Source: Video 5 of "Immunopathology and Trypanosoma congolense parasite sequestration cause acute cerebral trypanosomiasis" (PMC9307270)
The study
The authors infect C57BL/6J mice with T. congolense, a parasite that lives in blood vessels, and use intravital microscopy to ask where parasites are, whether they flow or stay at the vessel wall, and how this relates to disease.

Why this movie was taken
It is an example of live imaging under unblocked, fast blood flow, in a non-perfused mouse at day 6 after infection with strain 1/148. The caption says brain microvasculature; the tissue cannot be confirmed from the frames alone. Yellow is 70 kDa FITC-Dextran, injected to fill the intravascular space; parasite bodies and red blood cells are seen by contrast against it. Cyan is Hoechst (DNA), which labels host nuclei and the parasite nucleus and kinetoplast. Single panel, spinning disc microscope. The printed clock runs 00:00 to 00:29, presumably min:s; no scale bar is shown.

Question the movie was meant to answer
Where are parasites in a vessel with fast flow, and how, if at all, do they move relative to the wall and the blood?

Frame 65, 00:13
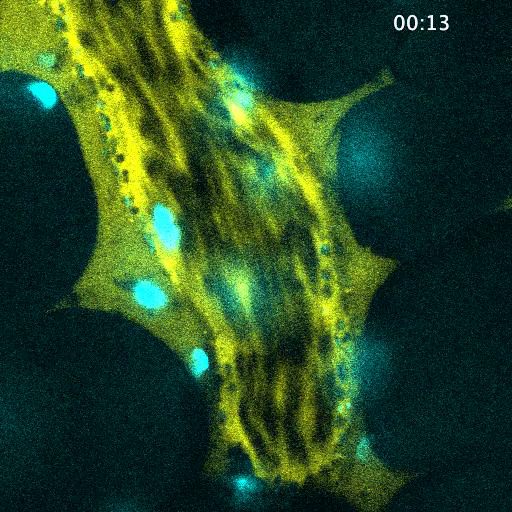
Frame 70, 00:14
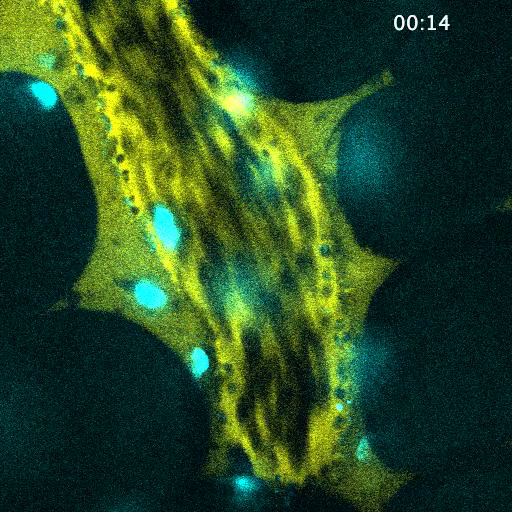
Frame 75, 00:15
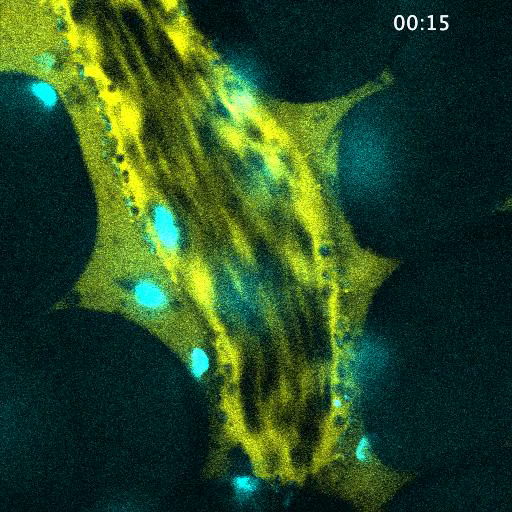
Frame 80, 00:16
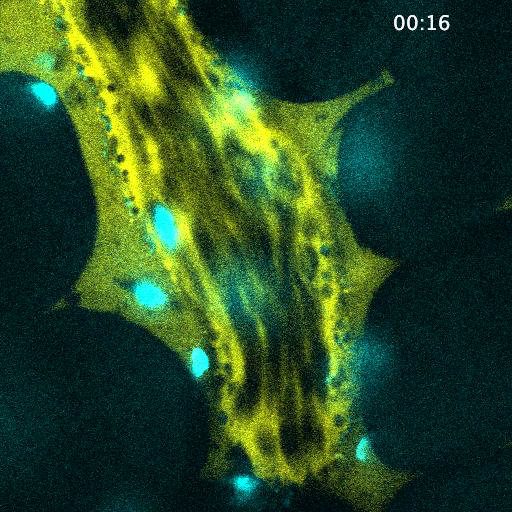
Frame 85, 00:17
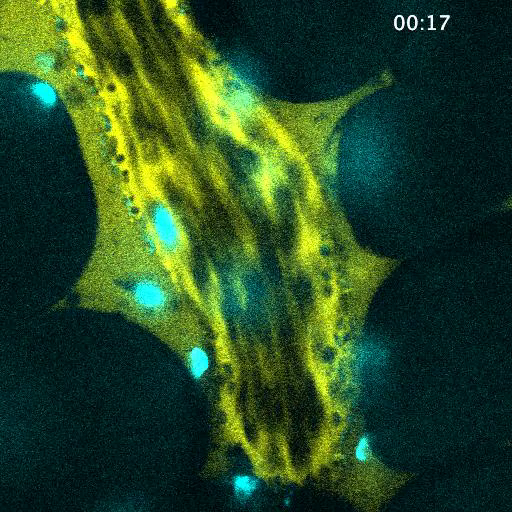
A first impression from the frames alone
One probable T. congolense travels several body lengths along the vessel margin, far slower than the blood. Seen: paired Hoechst-positive spots appear at 00:13, stay nearly still until 00:15, then shift in one axial direction to 00:29. Their separation is nearly constant and they stay crisp beside smeared red cells. Fixed profiles near the path stay put, so tissue drift does not explain the motion. Inference: the spots are one parasite's nucleus and kinetoplast. The total path is too long for swinging on one fixed anchor, so the contact must be absent, sliding or remade. This would be a third state between firm attachment and free flow: crawling, rolling, intermittent tethering or slow dragging. Weak points are the missing Hoechst link at 00:17 and about one new image per second.

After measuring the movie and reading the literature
Parasite travels slowly along fast vessel's edge
In a vessel where red cells are smeared by fast blood flow, one probable trypanosome stays in focus and moves one way along the vessel edge for at least ten seconds; the paper's own caption already says parasites in this video move along the vessel lining against the flow.

Trypanosoma congolense lives in blood vessels, where it is usually described as either flowing or stuck to the wall. The first reader saw one probable parasite doing neither: moving along the margin far more slowly than the blood.

What cannot be tested comes first. The file holds 30 distinct images, one per second. Dextran patterns in the lumen do not persist between them, so flow direction and near-wall plasma speed cannot be measured. Wall contact is not shown either: the path lies 15-35 px inside the outer dextran edge. Crawling, rolling, tethering and upstream swimming therefore cannot be separated from these pixels.

The motion itself is real, for one cell in one movie. Two small Hoechst spots appear at 00:13 and hardly move until 00:15. One smeared spot is seen at 00:16 and nothing above background at 00:17; the dim pair at 00:18 sits close to a static spot. From 00:19 the traveller is present in 11 of 11 images to 00:29, always going the same way at 6-24 px per second. Tissue drift is at most 0.1 px. A straight-track score from 00:18 is 75.5, against 33-41 after shuffling time and 16 before the pair appears. The later track is secure; that the 00:13-00:16 spots are the same parasite is likely (about 0.7) but inferred, and so the full 264 px path is too.

Two unequal spots, usually 8-12 px apart, fit a nucleus and kinetoplast. The separation falls to about 5 px twice, and the order of the spots is too inconsistent to tell which end leads.

No other movie clearly repeats it: 0 of 3 examined. Parasites in videos 4 and 7 mostly writhe in place by eye, and video 6 has slow flow. Automatic tracking of video 7 failed.

The source paper settles novelty. Its caption calls Video 5 parasite motility under fast flow along the endothelium and says parasites can be seen moving against flow. The figures that show intravital data plot no track or speed. Elsewhere, T. carassii crawls, rolls and anchors on zebrafish vein walls, and T. congolense swims at about 20 micrometres per second in still blood films.

So the observation stands, the intermediate state is a fair description of one cell, and its mechanism is untested. It is the stated point of the video, not an overlooked result. What remains is a measured track and the caution that the released file cannot verify 'against flow'; the 20 frames-per-second recordings described in the Methods might.

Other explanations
1. Downstream slow drag, rolling or repeated tethering. For: pixels give no flow direction; near-stop then uneven steps (2 to 35 px/s). Against: caption says against flow; t19-t29 is fairly steady. About 0.25.
2. Free passive transport in a slow marginal layer. For: contact not shown; track is 15-35 px inside the edge. Against: nearly stationary at t13-t15, and dextran patterns in the lumen bands do not persist between images, though that test is blind at 1 image/s. About 0.05-0.1; needs tracers.
3. Two different parasites, one at t13-t16 and one at t19-t29. For: nothing above background at t17, and t18 sits near a static spot. Against: positions and speeds join smoothly. About 0.3. Serial different cells within t19-t29: <0.05.
4. Leukocyte or platelet. Against: two small spots (fitted sigma mostly 1.5-3 px), much smaller than host nuclei in view. About 0.03.
5. Tissue or focal drift. Against: drift <=0.1 px. Focus varies at lower right and may explain dimming, not 254 px of travel. About 0.01.
Rivals 1 and 2 compete with active upstream motion; 3 concerns track identity and is a separate question.

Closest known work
Nearest: PMC9307270 (the source, passages opened): the same movie, already captioned as motility along the endothelium against flow. Left as new: only a measured track, its pause, and the caution about direction.
PMC6759355 (passages opened): T. carassii in zebrafish crawls along vein walls with the whole body, rolls or bounces in the cell-free layer, anchors by the posterior end in strong flow, and was seen swimming against flow where red cells were excluded but never with normal red cell numbers. Same kind of intermediate state; different species and host.
PMC4752354 (passages opened): T. congolense in wet blood films is mostly tumbling, a weak swimmer, with forward runs near 20 um/s and brief backward swimming; no vessel wall or flow.
PMC11865532 (passages opened): T. congolense, including strain 1/148, resists detachment under measured shear in microslides; keyword search found no passage on travel along the wall.

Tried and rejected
1. Flow direction by dextran cross-correlation: below the shuffle null in all lumen bands; only the outermost band (-12 to -4 px) exceeded it, at lag about 1 px, i.e. static structure. The same test on blue recovers the parasite.
2. Posterior-end-first travel: suggested at t19-t21 only; fits give inconsistent order elsewhere; dropped.
3. Second traveller on the left wall: faint at t27, bright at t28, not followed; a later automatic check returned only the neighbouring host nucleus, so it neither supports nor refutes it.
4. Constant spacing as proof of one rigid body: fails at t18 and t21.
5. Recovering the parasite at t17: nothing above background.
6. Automatic tracking in video 7: failed by fragmentation.
7. Tissue mislabelling: round dark spaces with dextran between them resemble adipose or pancreatic stroma, as in video 4; an impression, not tested.

